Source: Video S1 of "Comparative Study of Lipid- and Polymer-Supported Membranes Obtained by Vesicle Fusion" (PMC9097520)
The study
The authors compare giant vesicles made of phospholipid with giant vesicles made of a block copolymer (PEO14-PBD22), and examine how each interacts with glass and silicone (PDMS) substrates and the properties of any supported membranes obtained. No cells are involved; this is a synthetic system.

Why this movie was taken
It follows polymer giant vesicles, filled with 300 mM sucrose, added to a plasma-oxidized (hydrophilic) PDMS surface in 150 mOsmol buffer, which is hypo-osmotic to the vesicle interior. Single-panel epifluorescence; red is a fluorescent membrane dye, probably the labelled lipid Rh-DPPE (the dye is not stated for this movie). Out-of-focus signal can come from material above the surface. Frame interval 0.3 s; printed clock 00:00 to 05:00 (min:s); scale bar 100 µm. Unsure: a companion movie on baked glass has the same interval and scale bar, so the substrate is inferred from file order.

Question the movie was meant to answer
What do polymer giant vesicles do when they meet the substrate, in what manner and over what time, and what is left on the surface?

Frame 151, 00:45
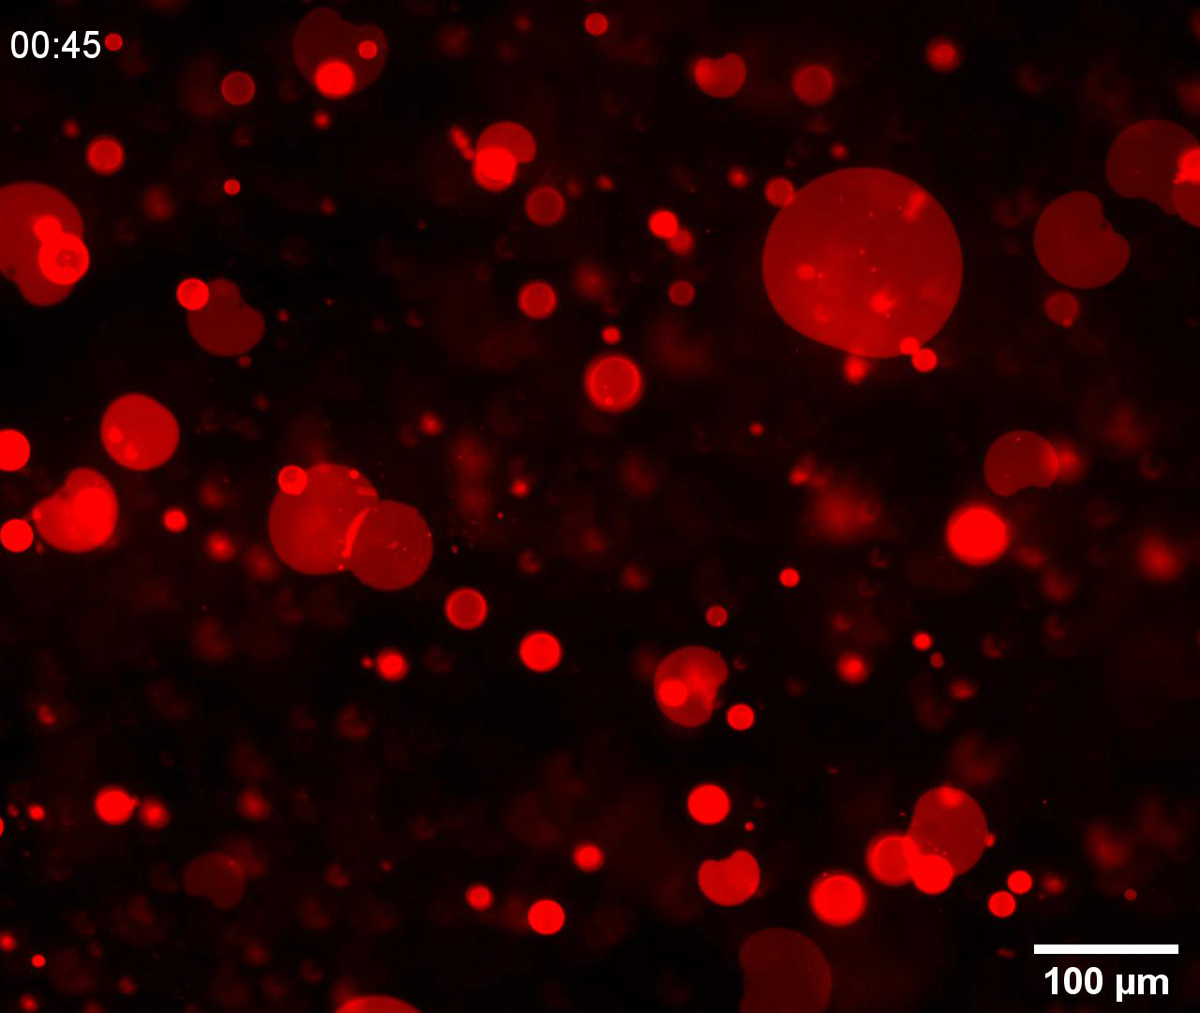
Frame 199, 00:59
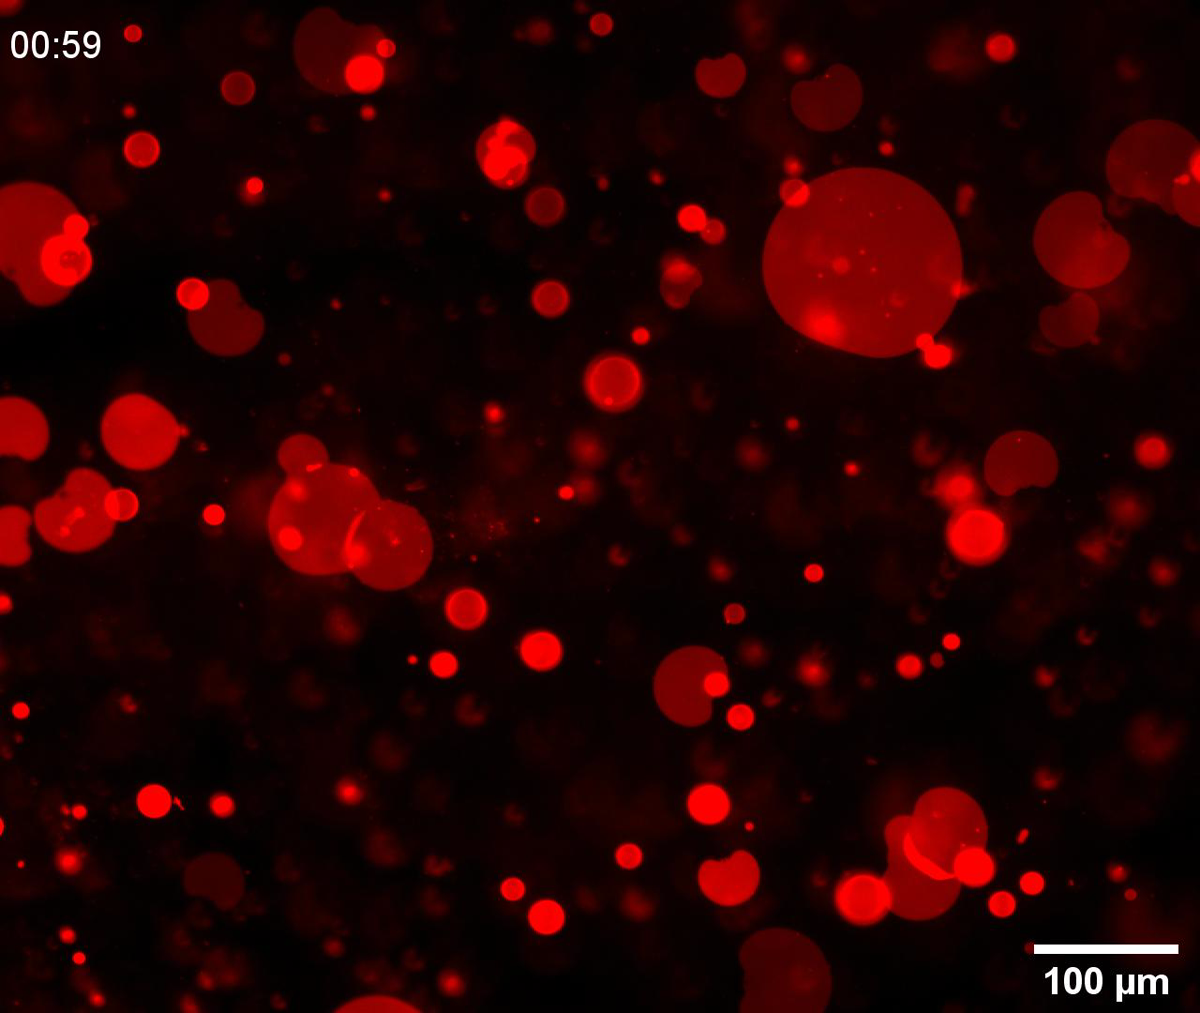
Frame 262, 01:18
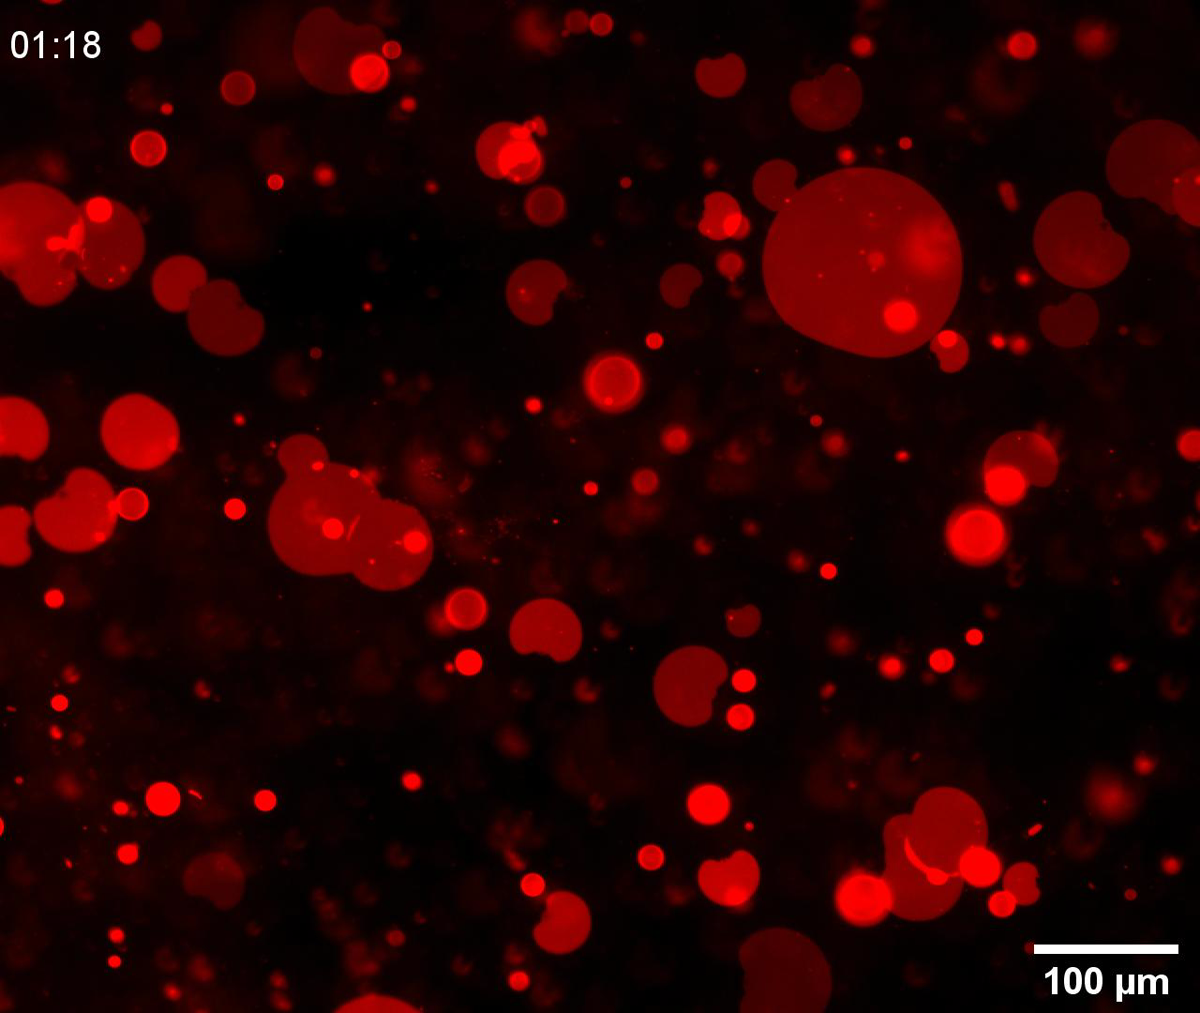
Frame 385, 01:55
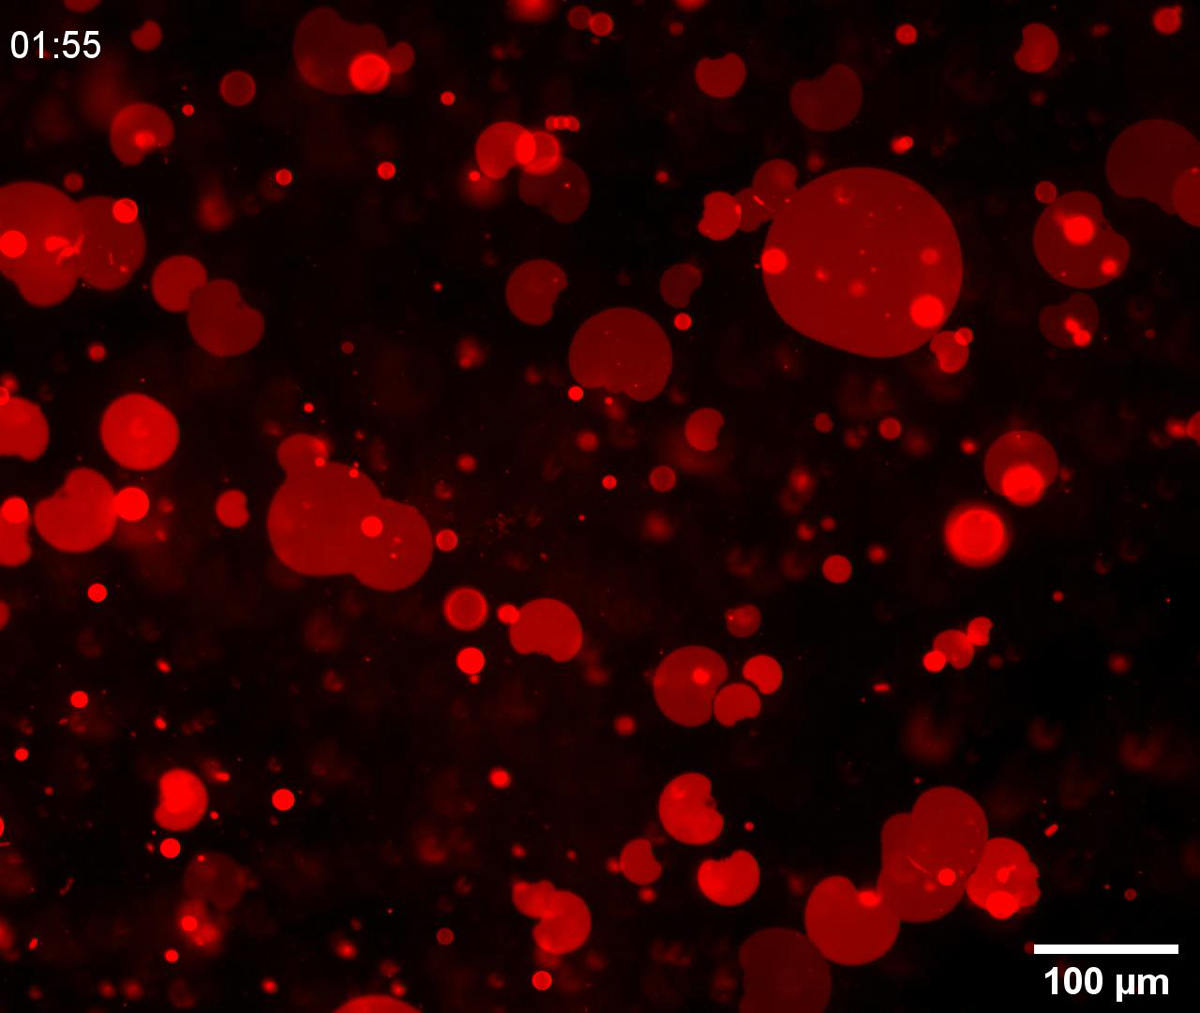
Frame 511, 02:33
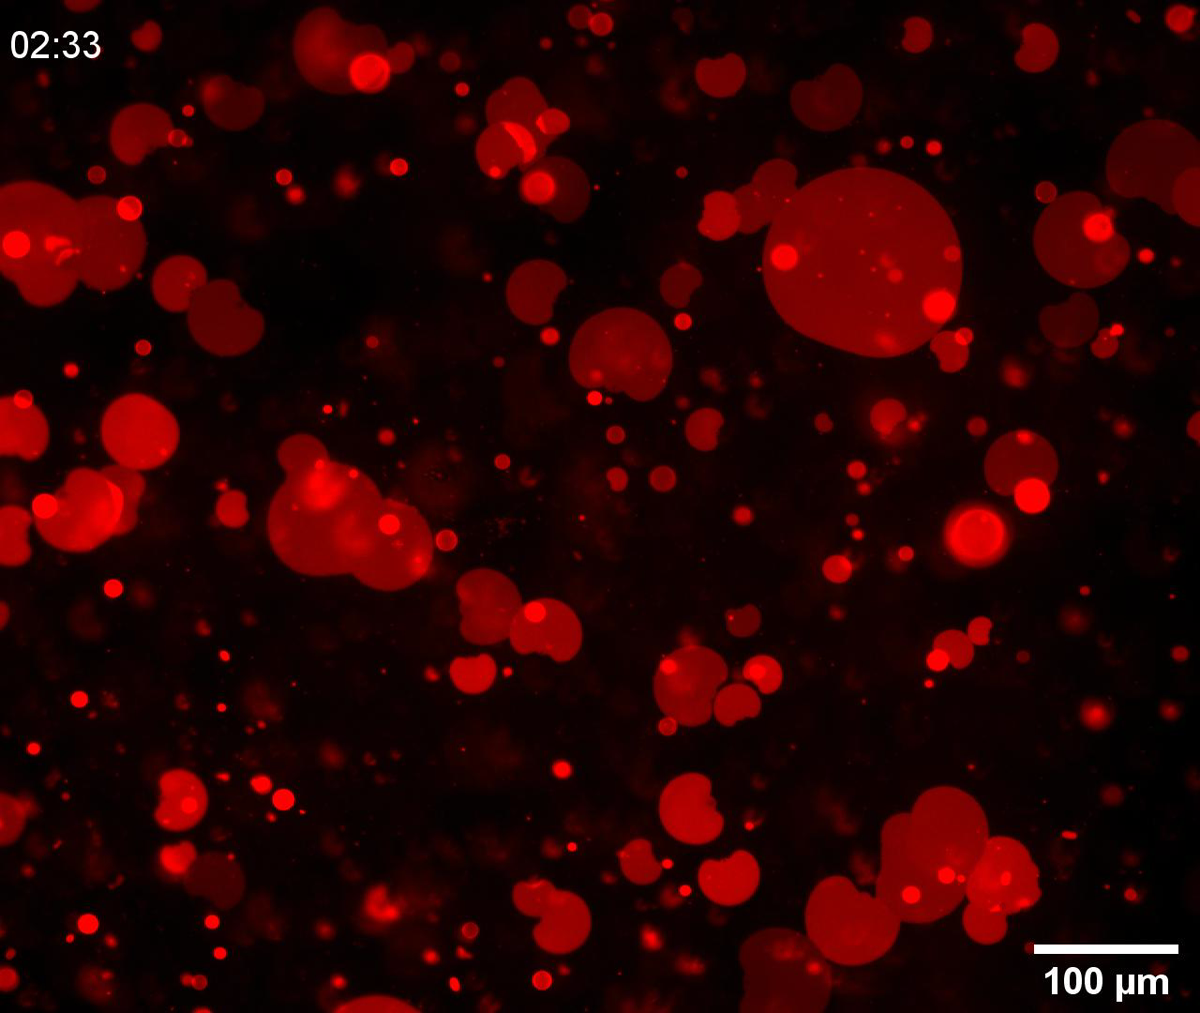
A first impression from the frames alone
Overlap crescent at a sheet junction retracts and gathers into a round, vesicle-like body. Seen: a vesicle bursting against an older sheet leaves a bright crescent at the seam. Over roughly a minute the crescent thins and shortens while its end swells into a compact round body about 12 µm wide, which stays on the seam. The notes report the same ending at the left patch, while other crescents narrow and vanish. Inference: membrane deposited on another polymer sheet is not anchored. Its edge retracts under line tension and may reseal as a new vesicle, reversing vesicle rupture locally. The background does not mention this step. A small pre-existing vesicle trapped at the seam and absorbing the crescent is an alternative.

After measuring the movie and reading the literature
Overlapping polymer sheets ball up; some blobs shrink
When an artificial polymer vesicle bursts against a sheet left by an earlier one, the overlapping rim can pull back and ball up into a round blob, but three of the six blobs followed later shrank, so a round blob here cannot be taken as a re-formed vesicle.

A polymer vesicle that bursts beside an existing sheet lays part of its membrane over that sheet, seen as a bright crescent. The first reader saw one crescent gather into a round body and suggested local reversal of rupture. The decisive tests of closure and dye conservation cannot be made: the key structures are clipped and there are no z-stacks.

The event is real. At the lower right the crescent appears at frame 161 with no body in its visible part. A swelling develops inside it after about frame 205, is rounded by frames 257-291 and reaches about 12 µm. Two corrections are needed. The body is nearly full-sized before much of the crescent has gone, so the rest does not visibly end up in it. The left-patch crescent simply vanishes; the round objects there drifted in.

After the reported window the body shrinks from about 12 to 7.4 µm by frame 979, while one free vesicle on the same sheet stays at 12 µm. That argues against focus drift and bleaching, though it is a single control. A second body forms similarly and is gone by frame 773. On glass, a third shrinks within about 20 s, partly under glare.

The opposite outcome also occurs. A small body in the upper cluster stays to the end, one on glass was still growing at the end, and one separates from its strip but was followed for only about 7 s. Over both movies, 6 of 10 hand-picked crescents made a body and 3 of those 6 shrank.

In the one crescent where layers could be counted, brightness equals old patch plus one new bilayer (221-237 observed, 228-240 predicted, 320 or more for two). It widened for seconds, then retracted almost completely.

The reading I favour is a weakly held overhang that retracts and may bunch into a bleb or fold, which can drain. Retraction and shrinkage are seen; the driving force, the connection and the fate of the lost membrane are inferred. Resealing is not shown for any body; shrinkage counts against it for the featured one without excluding it.

The source text mentions bright excess membrane and osmotic blebs, not this sequence; Figs 2-6 were not opened. Connected blebs from membrane patches lying on another membrane are known in annexin-treated lipid. I score this as a new case of a known kind.

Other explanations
1. Resealing into a closed vesicle (the first reader's view): about 25% for A and B, about 40% for F and J. For: round shape; A matches a free vesicle in size and look; J separates from its strip; F, G and J do not shrink. Against: A shrinks from about 12 to 7.4 µm and B disappears, while the one free vesicle measured throughout does not; patch edges stay apart at 21 °C (source text). Not excluded: a closed vesicle that leaks, flattens or itself later merges with the sheet.
2. A small pre-existing vesicle trapped at the seam and absorbing the crescent: about 8% for A. For: A's right end is hidden until about f205. Against: the swelling broadens gradually with no arrival. Visitors do explain the left patch.
3. Folded or solid aggregate: about 10%. For: late irregular shape of B. Against: smooth round shape and gradual shrinkage of A.
4. Imaging artefact: under 3%. Clipping hides brightness but not the changes in outline; one control vesicle keeps its size; balling up repeats in S2.

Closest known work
PMC6037701 (passages opened) is the nearest outside paper: annexins make free-edged lipid patches on a primary membrane contract, fold and form round blebs that stay connected. Same: a patch lying on another membrane retracts while round bodies form within minutes. Differs: lipid, protein-driven, blebs start at internal defects. Left as new: the same kind of change without protein, in a block copolymer, at the overlap left by a vesicle burst, with some bodies later shrinking.
PMC9097520 (source, opened): same movies; reports bright excess membrane and blebs, but not this sequence or its timing.
PMC5696365, PMC9800579 (abstracts only): annexin-driven curvature.
PMC13217610 (abstract only): tubular networks from supported lipid membranes.
Ngassam 2021 (supplement reference S3) was not returned by search and was not read, so the search is incomplete.

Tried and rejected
Dye conservation: could not be run, since A, B and much of F are clipped at 255. Regression of body disk on crescent area: slope +0.20, the wrong sign for transfer, and contaminated by a neighbouring vesicle and thresholds. Thresholded area of D: contaminated by drifting vesicles, so D rests on images. Intensity transect of D: placed off the patch, discarded. Two further control vesicles: tracks failed, one locking on only from about f841 (about 11 µm, stable), so the control is effectively one vesicle. Crescent I in S2 (a thresholded strip of 61-79 px with no trend) was measured without a clear shape and is left out of the count.

